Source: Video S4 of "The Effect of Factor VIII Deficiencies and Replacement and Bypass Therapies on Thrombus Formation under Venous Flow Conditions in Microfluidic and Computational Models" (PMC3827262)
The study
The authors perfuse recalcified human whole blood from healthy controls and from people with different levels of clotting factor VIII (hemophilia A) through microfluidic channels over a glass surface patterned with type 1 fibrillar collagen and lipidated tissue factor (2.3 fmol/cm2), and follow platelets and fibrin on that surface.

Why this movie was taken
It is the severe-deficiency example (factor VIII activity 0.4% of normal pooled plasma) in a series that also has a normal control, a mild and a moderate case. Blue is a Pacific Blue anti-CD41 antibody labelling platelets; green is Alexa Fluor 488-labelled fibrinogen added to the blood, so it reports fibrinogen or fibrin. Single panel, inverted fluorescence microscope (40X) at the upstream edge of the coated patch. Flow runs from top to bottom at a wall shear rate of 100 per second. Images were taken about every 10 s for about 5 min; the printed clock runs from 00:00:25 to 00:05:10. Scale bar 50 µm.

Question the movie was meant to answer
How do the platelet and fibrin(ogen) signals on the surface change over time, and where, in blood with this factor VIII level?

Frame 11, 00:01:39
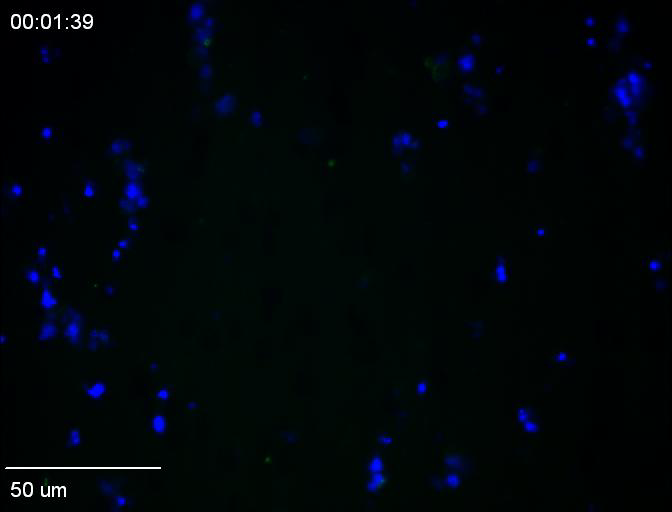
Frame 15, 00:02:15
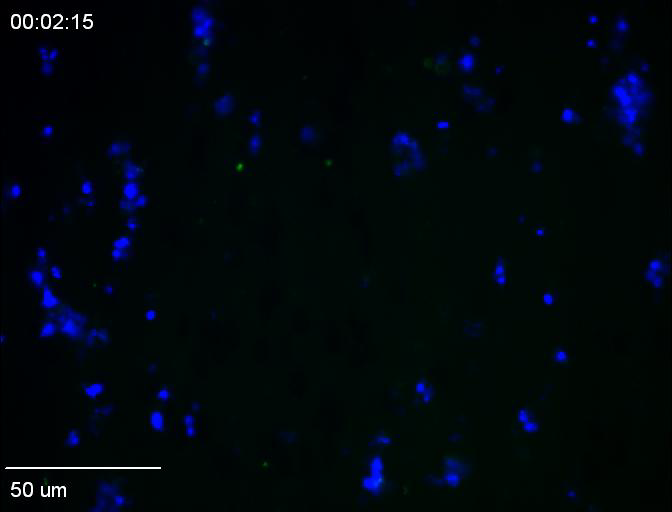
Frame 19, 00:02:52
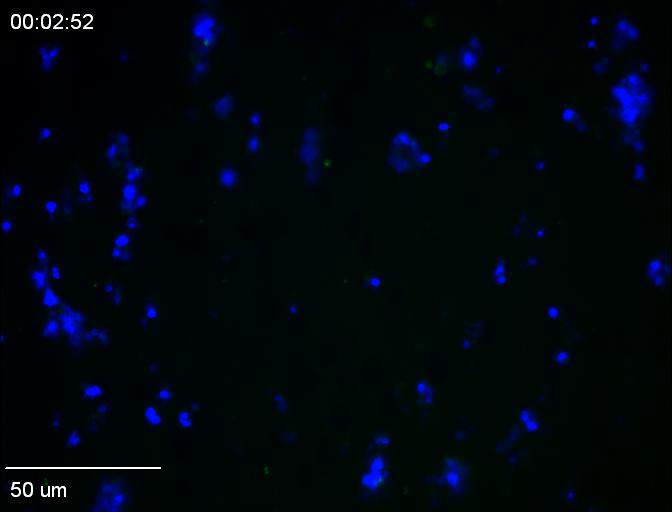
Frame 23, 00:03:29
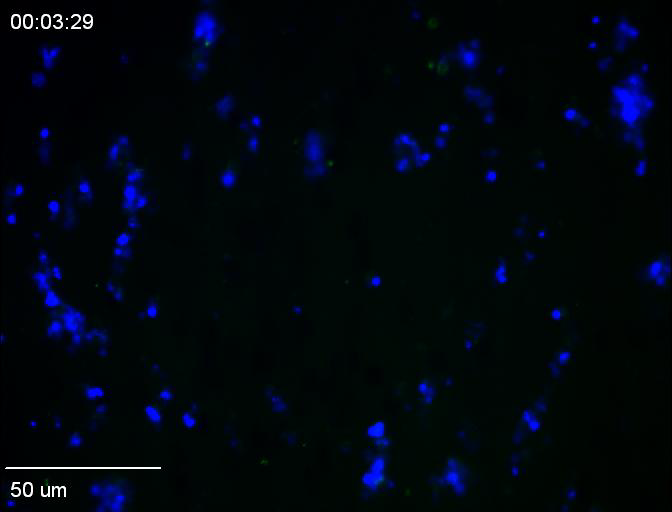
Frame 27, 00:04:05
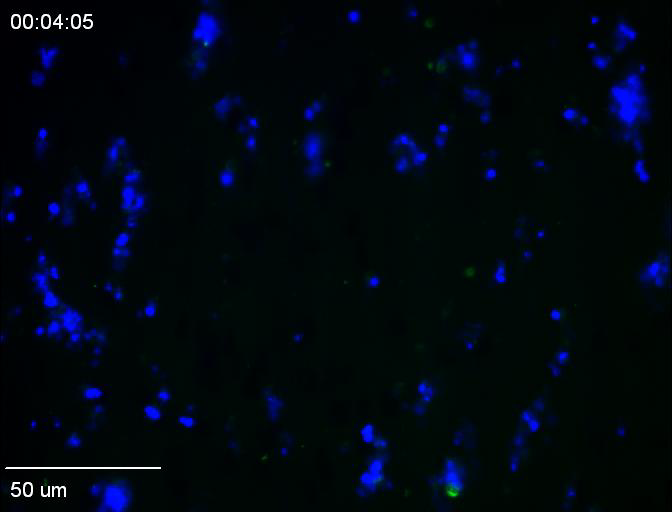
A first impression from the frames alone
A platelet aggregate appears to contract across and against the flow with no visible fibrin. Seen: in the close-ups, the two main bodies of this group are about 8 µm apart at 90 s and about 5 µm apart by 227 s. The outer one shifts inward by nearly 3 µm and slightly upstream. The inner one shifts about 3 µm upstream. The triangular body moves about 2 µm sideways toward the group. Nearby lone platelets stay nearly still or creep downstream, so stage drift is unlikely. Flow can push bodies downstream but cannot easily pull them together sideways and upstream. Known: platelets pull on their contacts with actomyosin through integrins. Inference: αIIbβ3 contacts and bound plasma fibrinogen carry contractile load here without a detectable fibrin network. The notes mentioned contraction only as a possibility. Caveats: these are eye-read positions, and newly landed platelets could shift the apparent centres.

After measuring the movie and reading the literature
Platelet clumps tighten with no visible fibrin
In one movie of blood from a person with severe hemophilia A, neighbouring platelets stuck to a surface slowly drew closer together, some of them sideways or against the flow, although hardly any fibrin could be seen; what pulls them was not tested.

What pulls the platelets was not tested. No inhibitor movie exists, there is no depth information, and a few unlabelled fibrin strands would be missed. What is seen is motion.

The first reader reported that three bodies of one aggregate draw together. Against two fixed surface specks, two of the three do so clearly. The outer body, one compact spot throughout, moves 2.4 µm inward and 1.5 µm upstream, mostly between frames 13 and 22, then stops. The triangle moves 1.4 µm sideways, not upstream. The inner body is mixed: its centre rises 3.8 µm, but fresh platelets land on its upstream side, and its core at first moved slightly downstream. The gap closes partly by motion and partly by filling.

The behaviour is general in this movie. Tracked spots move 0.65 µm toward nearby platelet mass in 110 s, against 0.06 when displacements are reshuffled. All 13 of 13 groups joined at the end shrink, and 12 of 12 without the named group; a synthetic movie of frozen platelets with the same brightness changes does not. Choosing groups by final contact favours that result, so I repeated it using starting distance only: 29 of 38 tiles and 151 of 215 pairs come closer, while pairs 20-40 µm apart do not. The effect is not uniform: 46% of spots move little either way, and platelets upstream of a mass do not approach it significantly.

Convergence repeats in three of three other movies by two tests, but only in two of three by the strict one; the moderate case is not significant. Fibrin-free convergence is firm only in the severe movie, and there the low-green pairs are most of the same data.

Active platelet contraction is the best inference, about 80%. Whether the load runs through αIIbβ3 and fibrinogen, collagen fibres or sparse fibrin is open. Settling or rocking remains possible, about 10%.

The source paper's passages, Figures 1-3, 6 and 7, and the searched supplement give end-point areas and fibrin curves, not platelet motion. The nearest paper I opened, PMC8745329, scores contraction on collagen/TF surfaces and shows that thrombin-receptor and αIIbβ3 blockers reduce it. PMC7368055 reports contraction before fibrin. A fibrin-independent mechanism was named in 2008, known here only as a citation. What remains new is a tracked example in one severe hemophilia A sample at venous shear. Several donors, blebbistatin, tirofiban and confocal stacks would settle the cause.

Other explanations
1) Added platelets shift apparent centres: true for part of the inner body. As general cause about 5%: frozen controls with the same brightness changes do not converge.
2) Drift or jitter: about 1%; pair distances are drift-free.
3) Pulling through collagen fibres rather than platelet-platelet contacts: contractile too, not separable; thin collagen fibres lie among severe aggregates in Fig. 1H. About 30% as a main or joint path.
4) Sparse unseen fibrin bears load: green rises on platelets and only 1 in 100 fibrinogen molecules is labelled. The lowest-green pairs converge as much, but they are 133 of the same 215 pairs, so this is not an independent test. About 20%.
5) Passive settling, rocking, wake or focus change: the group sharpens with time and there is no z-stack. Flow explains neither the upstream nor the sideways motion easily. About 10%.
6) Grouping by final contact: a real bias in a check, answered by a check, where the effect remains but is weaker.
(3 and 4 may act together with contraction; the percentages are not exclusive.)

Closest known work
NEAREST OPENED: PMC8745329 (passages): whole blood on collagen/TF forms "contracting thrombi", later surrounded by fibrin; contraction, scored by eye, falls with early PAR1+4 block and with tirofiban (αIIbβ3). Same kind of surface and supplies the inhibitor evidence missing here; differs by scoring and no hemophilia A seen in the passages.
PMC7368055 (passages): TF increases thrombus contraction "preceding the formation of a fibrin clot", effect independent of shear 1,000 or 150 per second; contraction scored by eye; patients seen include FV, FXI and FXII deficiency, none with FVIII.
PMC10877441 (passages): blebbistatin lowers human platelet traction force; cites Ono 2008. PMC8394358 (passages): also cites it.
Ono et al. 2008 Blood, "Identification of a fibrin-independent platelet contractile mechanism...": known only as a citation, not opened; by title the nearest mechanism.
PMC5668372 (search opening only): platelets pull on fibrin fibres; differs by needing fibrin.
Tunströmer 2018 is recalled from memory; not found.
LEFT AS NEW: tracked convergence in one FVIII-deficient sample at 100 per second without visible fibrin.

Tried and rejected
Masked phase correlation gave zero in y; replaced by specks and median steps. A first follow of the near speck started at the wrong place and was discarded. Small-kernel tracking of the inner core after frame 16 hops between platelets and is not used. My earlier statement that all four directions converge is withdrawn: with mass downstream it is not significant in main (0.39±0.27), normal (0.11±0.11) or moderate (0.27±0.17), and in normal the mass-right case is weak (0.15±0.09). Sparse tracks in the normal movie show no significant convergence (p=0.11). Low-green tracks in normal are too few (n=7-11; 0.31±0.30 at the looser cut). Isolated platelets >8 µm from others drift downstream +0.39±0.15, but n=7 only. In mild, distant pairs also approach by pair mean (-0.21), not by tile (+0.23±0.21). Frozen control of moderate: 6 of 7 groups shrink slightly, -0.09±0.06. No frozen control was run for the start-based pair test. No ranking by FVIII level: one movie each, different intervals.

